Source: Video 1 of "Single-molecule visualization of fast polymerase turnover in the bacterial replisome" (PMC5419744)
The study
The authors reconstitute coupled leading and lagging strand replication from purified E. coli proteins on single DNA molecules, and use fluorescently labelled polymerases to follow the behaviour of DNA polymerase III at the replication fork.

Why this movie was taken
It follows polymerases on one DNA molecule in a flow cell; there are no cells. A 7.2 kb circular template is tethered to the surface through its 5' tail. During rolling-circle replication the DNA product is stretched by buffer flow and the circle, with the fork, moves away from the anchor point. Pol III* (polymerase cores plus clamp loader, without the sliding clamp) was assembled separately in two colours, through SNAP-tagged alpha subunits: a red dye, shown in magenta, and a green dye. They were mixed 1:1, total 6.7 nM, and are present in solution. Overlap of the colours appears white. Near-TIRF imaging, 31 °C, single panel. The printed clock runs from 0 to 59 s. No scale bar.

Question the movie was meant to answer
Where are the two colours of labelled polymerase on the DNA, and how does the signal at each position behave over time?

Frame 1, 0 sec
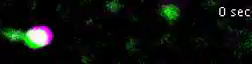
The system is a bacterial replisome rebuilt on one tethered DNA circle. In E. coli forks, DnaB helicase unwinds the parental duplex while the clamp loader holds polymerase cores for both strands. The leading-strand core extends the 3' end around the circle, and the displaced tail is primed repeatedly by DnaG and copied as Okazaki fragments, with β clamps holding the polymerases on DNA. Each round lengthens the flow-stretched product and carries the fork farther from the anchor. Because each Pol III* was assembled in one colour and both pools remain in solution, the movie can test whether a fork keeps its original polymerases or takes in new ones, and whether any stay behind on the product.

Now both populations sit together in one intense, largely overlapping spot. More than one Pol III* is therefore probably at or near this site, unless cores were swapped between assemblies; the spot is too diffraction-blurred to separate fork from nearby DNA. Red-labelled signal extends slightly farther on one side, which could be a real offset or channel misregistration. Green-labelled polymerase also trails on the other side, possibly on product DNA. The isolated green-labelled spot away from this line is probably surface-adsorbed or on another molecule. One frame cannot show synthesis or exchange.

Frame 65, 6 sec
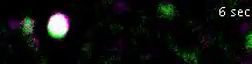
Both populations of Pol III* stay together on one mobile DNA complex. The joint spot shifts as a unit, so its polymerases are probably held at the fork or on DNA close to it. The isolated site keeps its place, but red label joins its green between about 2 and 5 s and then leaves. It is therefore probably a fixed site that more than one Pol III* can visit, rather than a single adsorbed protein.

The complex ends farther from the trailing signal's side, which fits product lengthening. However, it made only small swings for 3 s, stretched forward at 4 s, fell back at 5 s and jumped ahead at 6 s. Synthesis would not retract like that; thermal swinging of the tethered DNA probably dominates, so fork advance is not yet established.

Behind it, the faint trail becomes a separate weak spot, mostly green, where red label brightens for about half a second near 6 s. It may be a site on product DNA that polymerases visit, but it flickers too much to be sure. A red-labelled spot far ahead at 1 s was gone by 2 s, probably Pol III* from solution touching down briefly.

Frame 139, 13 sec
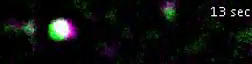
Both polymerase populations stay on the same DNA complex for another 7 s, with no lasting loss of either label, so Pol III* is held here far longer than in the brief contacts seen elsewhere. The signal is saturated, so one-for-one exchange with solution polymerase would be hidden.

The complex falls back between 8 and 9.5 s, springs forward at 10 s, falls back again at 11–12 s and returns close to its 6 s position by 13 s. Thermal motion of the tethered DNA therefore still dominates, and net fork advance is not established. Red-labelled polymerase sits slightly ahead of green-labelled by a small, nearly constant amount, which is probably channel misregistration.

The faint trailing signal moves back and forward with the complex at a similar spacing. An optical halo would surround the complex, but nothing comparable appears ahead of it, and from about 7 to 10 s a red-labelled signal lies farther back than the green one. Polymerases on the product behind the complex are therefore the better reading.

At the isolated stationary site, red-labelled signal is strong from about 10.5 s and rivals or exceeds green until 13 s. This repeats the earlier red visit and supports a shared binding site, such as another DNA.

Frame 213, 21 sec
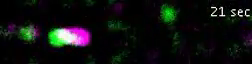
The DNA complex is now spreading along the flow axis, with its two Pol III* populations partly resolved. Until 17 s it moved roughly as one compact spot. From 18 to 21 s, red-labelled signal reaches farther ahead while the rear green-labelled edge swings around nearly the same place, with both labels overlapping between them. The red lead roughly doubles or more, which a fixed channel offset cannot explain. Some green-labelled polymerase is probably on product DNA behind the fork while red-labelled polymerase travels with or near it, as expected if synthesis lengthens the DNA between them. New binding or DNA stretching could also contribute.

Averaged over its swings, the leading end now lies about one and a half complex-widths beyond its place at 0 s, and the complex no longer returns to its first positions. Three seconds alone would not show fork advance, but this longer drift makes it likely.

Behind the complex, red-labelled spots brighten at 16–17 s and largely fade by 20 s, while green-labelled signal persists. Such independent changes suggest brief binding to the product.

The isolated stationary site shows essentially only green label at 21 s; its red label was lost by dissociation or bleaching.

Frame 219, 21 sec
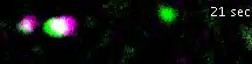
Within less than a second, the two Pol III* populations come back closer together on the DNA complex. Both labels persist, but the red-labelled leading edge draws back relative to the green-labelled rear, mostly over the last few frames, and the joint spot becomes more compact. Synthesis cannot run backwards like this, so part of the earlier widening was stretching. The flow-stretched product probably relaxed between bound polymerases, although a drop in saturated red-labelled signal, from dissociation or dye blinking, could also pull that edge in.

The complex also swings backward and forward while the stationary green-labelled site stays put, so over such a short time thermal motion of the tether masks any fork advance. The weaker trailing signal follows the complex's rear at nearly constant spacing, as expected for polymerase on the same DNA rather than on the surface. Its red-labelled share rises at the end, but one flickering frame cannot establish new binding.

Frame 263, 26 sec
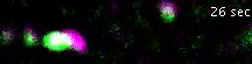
The DNA complex lengthens and begins to show two Pol III* sites. At 22 s it is pulled out for a few tenths of a second, with a green-rich rear and a red-rich front that also carries green. At 23–24 s the labels nearly coincide again: green-labelled polymerase reaches almost to the red-labelled leading edge, and the whole complex is about half as long again as the early compact spot. From about 24.5 s red-labelled signal mostly leads, two lobes resolve at times near 26 s, and in the last few tenths of a second the front is mostly red.

Polymerases of both labels therefore probably occupy two nearby sites, perhaps the fork and product just behind it, and the changing label balance reflects binding, blinking or unequal stretching. A simple assignment of red to the fork and green to product does not hold through this interval. The whole complex also swings sideways at 26 s, so the tether remains floppy.

Red label joins the nearer trailing spot at about 22–24 s and then weakens, and a second faint trailing signal recurs behind it by 25 s. Changing label balance suggests polymerases turning over on product.

The stationary site regains red label at 26 s beside persistent green, probably by new Pol III* binding, unless a dye had blinked.

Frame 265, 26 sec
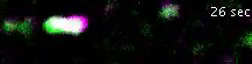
Green-labelled Pol III* shows strongly again at the front of the DNA complex, in the lobe that for about the last half second carried mostly red label. The change comes in a single step of about a tenth of a second. The green-labelled rear edge holds, the complex's overall length barely changes, and the overlap now runs nearly to the leading end. Synthesis or stretching would not fill the front this way.

Green label had reached the front at 23–24 s and again at about 25.5 s, so this is a return rather than a first arrival. A green-labelled Pol III* may have bound from solution, joining the red-labelled polymerase rather than displacing it, since red label persists. A blinked dye recovering, or green-labelled polymerase swinging forward on floppy DNA, fits equally well, and only one frame shows it. Both labels may therefore be present at or near the fork.

The complex still swings sideways. Label changes in the trailing signals and stationary site are within their usual flicker.

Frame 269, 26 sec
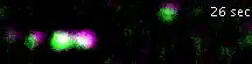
The DNA complex again resolves into two clusters of Pol III*, each carrying both labels. They separate, merge for about two tenths of a second, then separate again as the whole complex swings sideways and forward. Polymerases probably occupy two sites on the same floppy DNA, perhaps the fork in front and product behind, with thermal motion changing the distance between them. Such rapid reversals cannot be synthesis or repeated unbinding.

Green-labelled polymerase stays at the front in successive frames, so its return there was not a one-frame accident, though swinging could still mimic new binding. The rear cluster is richer in green label and the front in red.

Red label also sits toward the same side of green at the stationary site and, at the end, in the nearer trailing spot. This small constant channel offset is mostly sideways to the flow, so it colours the clusters' flanks. It is too small to account for the wide red lead seen at 20–21 s and 24.5–26 s, and it cannot create two clusters.

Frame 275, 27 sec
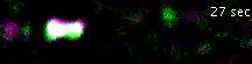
Both clusters of Pol III* now carry strong signal from both labels, so the red-rich front and green-rich rear of a moment ago did not last. The change comes in about a tenth of a second and holds, with the two lobes still recognisable at similar spacing. Both labels strengthen together along the complex while the stationary site does not brighten. The floppy DNA therefore probably dipped closer to the surface, where near-TIRF excitation is stronger; several polymerases binding at once is possible but less likely. Red label rims one flank of both clusters and green the opposite flank, as the constant sideways channel offset would produce, so these rims do not mark separate polymerases.

The complex falls back at the same step and stays near there, within its usual tether swings. The stationary site loses its red label by then, a visit of about a second, unless the dye blinked. The trailing spots still change label independently, as expected for separate polymerases on product.

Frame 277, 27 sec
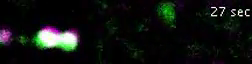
The two Pol III* clusters keep riding one flexible DNA, and neither population is visibly lost. They pull apart as the complex swings sideways and slightly forward. They close up again about a tenth of a second later as it falls back, ending behind where it began. DNA fluctuating between two occupied sites explains this reversal; synthesis does not. The front cluster dims while apart, more in red label than green, then brightens again. It probably moved briefly out of the strongest near-TIRF excitation or a dye blinked, since unbinding and rebinding this fast is less likely.

The trailing spots follow the sideways swing while the stationary green-labelled site does not, so they are not surface-adsorbed. The farther one stays mostly red-labelled and the nearer one green, then faint, as expected for separate polymerases on product DNA. A swing this brief says nothing about fork advance, which shows only as the slow outward drift of the leading end averaged over many swings.

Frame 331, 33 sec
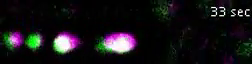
The DNA between the front and rear Pol III* clusters opens out suddenly. From 29 to 31 s the two formed one elongated complex that hardly advanced. Near 31.7 s the front cluster jumped ahead by about two complex-widths within two tenths of a second, while the rear cluster and trailing spots kept their places, and it then held roughly there to 33 s. Synthesis cannot be this fast. Product already made was probably looped, slack or stuck between the clusters and was pulled straight by flow. The rear cluster is therefore on product well behind the fork, although the jump does not itself measure fork advance.

Both labels persist in each cluster, so the fork-side group probably holds several Pol III*. A weak red-labelled polymerase is left just ahead of the rear cluster in the newly opened stretch.

At 28 s the two trailing spots change from flickering signals into persistent ones, the rearmost with strong green label within a few tenths of a second. This probably marks longer-lived Pol III* binding on product, perhaps on lagging-strand sites; red label joins the rearmost by 30 s.

Also at 28 s the whole complex dimmed for single frames while stretched, then recovered, from motion or lost excitation rather than unbinding. The stationary site loses much of its green label by 32–33 s, through dissociation or bleaching.

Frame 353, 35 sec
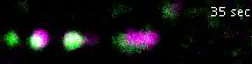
The product DNA appears to be stretching along its length, carrying its Pol III* with it. For most of this interval the front cluster fluctuates around its 33 s position, then moves well forward in the last half second, mostly in the final step. The rear cluster moves about half as far, and the trailing spots less still. Synthesis at the fork alone would not advance polymerases behind it in this graded way, so flow is probably straightening a slack or fluctuating tether. The widened front gap could include new product, but this jump does not prove it.

The two trailing sites change label separately. The nearer one gains strong red label by about 34 s beside its green, and the rearmost loses most of its red by 35 s while green remains. Binding of a red-labelled Pol III* at one and dissociation or bleaching at the other are likely.

A weak green-labelled spot briefly separates behind the front, and a weak red-labelled one persists ahead of the rear cluster, which is turning green-rich. At 35 s the front is smeared, with green label much weaker than red. Green-labelled polymerase may have dissociated or bleached, but motion or loss of near-TIRF excitation fits too, so one frame cannot establish exchange. The stationary site's green label flickers back, making permanent bleaching of all its dye unlikely.

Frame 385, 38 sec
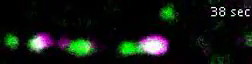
A green-labelled Pol III* now resolves as its own spot on the DNA, just behind a compact front cluster that still carries both labels. It was earlier a green fringe on the front's rear edge, becomes distinct by about 37 s and persists to 38 s. It keeps a nearly constant short distance behind the front while both move forward, so it travels with the front rather than falling behind. It is probably a polymerase bound close behind the fork, perhaps on a recent lagging-strand fragment, though the front cluster itself may lie on product. The last forward step is again graded, largest at the front and smallest in the trailing spots, so stretching contributes and synthesis is not isolated.

The front's green label returned almost at once, so its weakness at 35 s was motion or lost excitation, not dissociation. Green then spreads over most of the red-labelled tip, through compaction or binding.

The rear cluster loses much of its red label by 36–37 s and stays green-rich, suggesting red-labelled polymerase dissociated or bleached while green remained. A bright red spot beside the trailing polymerases at 37 s soon vanishes, probably a brief contact from solution.

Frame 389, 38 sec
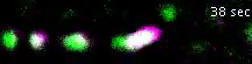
The DNA relaxes slightly, then its leading end swings sideways, with Pol III* remaining attached throughout. In the first tenth of a second the front cluster and the green-labelled polymerase just behind it drop back together. The rear cluster moves back less and the trailing spots hardly at all. This is the reverse of the earlier graded stretching, and it supports a flexible tether fluctuating in flow rather than synthesis.

In the last step the front cluster elongates and tilts while its green-labelled neighbour stays nearly in place. Both labels run along most of the tilted length, so several polymerases may be spaced along the DNA here, although motion during the exposure could also smear them. The neighbour persists throughout, which favours a bound polymerase over a brief contact.

The rear cluster regains overlapping red label in the last two frames, as the faint red signals flanking it disappear. Its earlier loss of red was therefore not lasting: red-labelled polymerase may have bound again or shifted along the DNA, or a dye may have recovered from blinking.

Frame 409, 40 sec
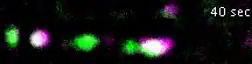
The DNA keeps stretching and relaxing in flow while its Pol III* stays bound. The front cluster falls back and springs forward twice. The rear cluster follows with a smaller swing and the trailing spots hardly move, in step each time. The front ends slightly beyond its 38 s reach, but that is within these swings, so it does not show synthesis. The green-labelled neighbour merges into the front when the DNA relaxes and separates again when it extends. It is therefore probably one polymerase held a short distance behind the fork.

The rear cluster loses its overlapping red label by 39 s and remains green; the return of red I noted at 38 s was brief. Faint red signals beside it come and go, suggesting short-lived binding to nearby product.

At the stationary site, green label fades as red appears at 40 s, and red dominates by the end. One Pol III* probably left and another bound, though bleaching plus separate binding fits too. Both labels persist at the front, where saturation would hide such a swap.

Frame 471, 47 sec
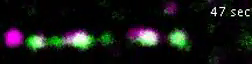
The fork has probably moved on, leaving Pol III* behind on the product. From 43 s the old front cluster resolves into two. The leading part moves ahead across a gap by 46 s, while the other keeps roughly its distance from the rear cluster. The rear cluster and nearer trailing spot do not advance, so this is not the graded stretching seen before. Fork advance is now better supported, although the leading end still swings back at 47 s.

As the two part, the old front turns red-rich at about 44–46 s, while the leading spot keeps both labels. The leading spot then becomes green-rich by 46–47 s as the old front regains green. The pool was probably divided between the two sites, and exchange at the fork is possible, but blinking or motion could contribute.

The pools are also mixing behind. The rearmost spot loses most of its green label by about 43 s, then gains red, which is bright by 45–47 s; replacement by a red-labelled Pol III* from solution is likely. The rear cluster, green-rich since 39 s, regains red label from about 42 s and is mixed by 47 s, probably by new binding.

Green-labelled spots now flank the rear cluster, the forward one recurring from 43 s, so more polymerase probably sits on product. The green neighbour behind the old front fades by 46 s, through dissociation, bleaching or merging. The stationary site flickers between green and red, favouring repeated binding.

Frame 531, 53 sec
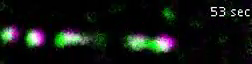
Pol III* is probably still turning over on the product, while the fork end swings freely at the tip of the tether. The leading polymerases reach farther forward and smear at 49–51 s, nearly fade for about a tenth of a second near 52 s, then return bright with both labels at 53 s, set back toward the old front cluster. So short a fading fits fast motion or lost near-TIRF excitation better than loss and replacement of polymerase. Most of the line also draws back at 53 s, so relaxation again masks fork advance. The tip regains red label by 48 s, is green-rich again near 49–50 s and carries both by 51 s. Several polymerases exchanging there would fit, but so would blinking.

Behind the fork, the rear cluster is red-rich from about 47 to 50.5 s. Its red label then weakens while a green-labelled polymerase at its rear edge brightens by 51 s and persists, favouring new binding with some loss of red. The old front cluster carries both labels at 51 s, turns red-rich for a few tenths of a second near 52 s, then green-rich, and the rearmost spot regains green at 53 s. Exchange is likely, but blinking or overlapping neighbours could contribute. The stationary site empties and ends green-labelled, as expected for repeated binding.

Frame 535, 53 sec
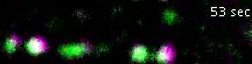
The DNA recoils and re-extends, carrying its Pol III* with it, so again there is no net fork advance. The tip draws back toward the old front cluster over the first two tenths of a second, then springs forward to about its starting reach. Meanwhile the whole line, trailing spots included, swings sideways much farther than the stationary site shifts, supporting polymerases riding one flexible tether.

The clearest label change is in the rear cluster. Its overlapping red label disappears in the first step, leaving a green-rich cluster with only weak red at its forward edge, and this holds. Red-labelled Pol III* probably dissociated, though four tenths of a second cannot exclude a blinked dye.

Green label bridging the old front and tip, strongest as they close up, is nearly gone when they separate at the end. A polymerase between them may have left or merged into a neighbour. The tip keeps both labels throughout, favouring lost excitation over replacement for its near-fading at 52 s.

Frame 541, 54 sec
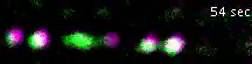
The product DNA keeps fluctuating in flow, and a red-labelled Pol III* may have just landed on it. A compact red-labelled spot appears ahead of the rear cluster, in the gap before the old front, where only faint signal was seen before. Overlapping red label in the rear cluster disappears at the same step, so red-labelled polymerase could instead have shifted along the product. With only one frame, a brief contact from solution is equally possible.

That overlapping red had come back and held through most of the interval, so its loss a moment ago was probably not the dissociation I suggested.

The tip and old front repeatedly swing forward and back, with the rear cluster moving less and the trailing spots least. Their small net forward shift remains within tether fluctuation. Label balance at both forward sites reverses within tenths of a second, too fast to read as exchange; both end with both labels. The stationary site loses green, flickers, and ends nearly empty.

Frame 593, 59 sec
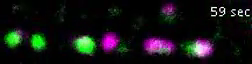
Pol III* is probably exchanging on the product behind the fork. The nearer trailing spot loses most of its red label from 55 s and stays green-rich, and the rearmost goes from red to green-rich by 56–57 s and stays so. In the rearmost spot, loss of one label with lasting gain of the other favours replacement by green-labelled polymerase from solution; in the nearer one, red-labelled polymerase may simply have dissociated or bleached. The rear cluster also loses its red label at about 57.5 s while green persists.

The red-labelled spot ahead of the rear cluster at 54 s faded within a second, so that was a brief visit. Weak green signal follows there, then weak red from about 57.5 s that becomes bright at 59 s, suggesting a repeatedly visited site on product.

The tip surges forward and smears at 57 s, recoils at 58 s and extends again, so tether motion hides any single step of the fork, although its average reach still creeps outward. It carries both labels, with green trailing. The old front changes from green-rich at its rear to red-rich from about 58 s, a change lasting over a second, which favours exchange or loss of green-labelled polymerase there. At the stationary site red label gains on fading green from 57 s and dominates at the end.

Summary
In this rebuilt E. coli replisome, helicase opens the DNA circle while Pol III* copies both strands, so product lengthens between anchor and fork. At 0 s, both Pol III* populations sit in one saturated complex with a weak trail toward the anchor. Thermal swings of the tether hide each step, but averaged over them the leading end drifts outward, by about one and a half complex-widths by 21 s. From 22 to 27 s the complex lengthens into two clusters, each with both labels. At 28 s the trailing spots become persistent. Near 31.7 s the front cluster jumps ahead by two complex-widths in two tenths of a second, too fast for synthesis, probably as looped or slack product is pulled straight. The leading end then resumes its slow outward drift, a green-labelled polymerase resolves close behind the front by 37 s, and a new leading spot parts from the old front at 43–46 s. By 59 s the leading end is about seven complex-widths out, the rearmost sites have hardly moved, and a row of labelled sites lies between. Fork advance over the whole minute is therefore very likely.

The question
The movie answers this largely for position and partly for exchange. Both labels are at the leading end for nearly the whole movie, so several Pol III* are probably there, and polymerases of either label lie behind it on product. A companion movie at 0.3 nM also shows an advancing leading end with sites left behind, but there the leading end is mostly one label for several seconds at a time and then switches. More Pol III* in solution thus seems to mean more polymerases, or faster mixing, at the fork, although these are single molecules. Sites behind the fork last many seconds and change label: the nearer trailing site is green at 30 s, mixed from 34 s and green-rich at 59 s; the rearmost goes green, red, then green; the rear cluster loses red by 37 s, regains it by 47 s and loses it again at 57.5 s. Replacement from solution is likely, but blinking and bleaching are not excluded. At the tip, the balance goes mixed, green-rich at 46–47 s, then mixed again. This suggests exchange at the fork without proving it, because saturation and motion hide one-for-one swaps. In cells, Pol III subunits stay at the replisome only about 4–6 s before exchange (PMC5403216).

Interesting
1. Polymerases occupy discrete, long-lived sites on product. They are on the DNA: they move with the tether and no matching signal lies ahead of the fork. Under similar conditions polymerases were reported to bind gaps between Okazaki fragments (PMC6486552), so these are probably fragment ends. That work gives forks of about 0.6–0.7 kb per second and fragments of 1–2 kb; if the rate is similar here, each spot spans several fragments, and only some ends are occupied or resolved. Label β and vary primase to see whether spacing follows fragment length.

2. The leading end jumps at 31.7 s after a slow stretch, while the polymerases behind stay put. I am fairly confident this is mechanical release of product already made, but not what held it: a loop between the clusters or a contact with the surface. Stain the DNA to measure its length, change the flow, or omit nucleotides.

3. One place ahead of the rear cluster is visited by red-labelled polymerase at 54 s, by green after that, and by red again from 57.5 to 59 s. This could be a vacant primer end or clamp. My confidence is low, since neighbours may shift. Test with dilute label, longer recordings and dwell times, comparing visits with and without β.

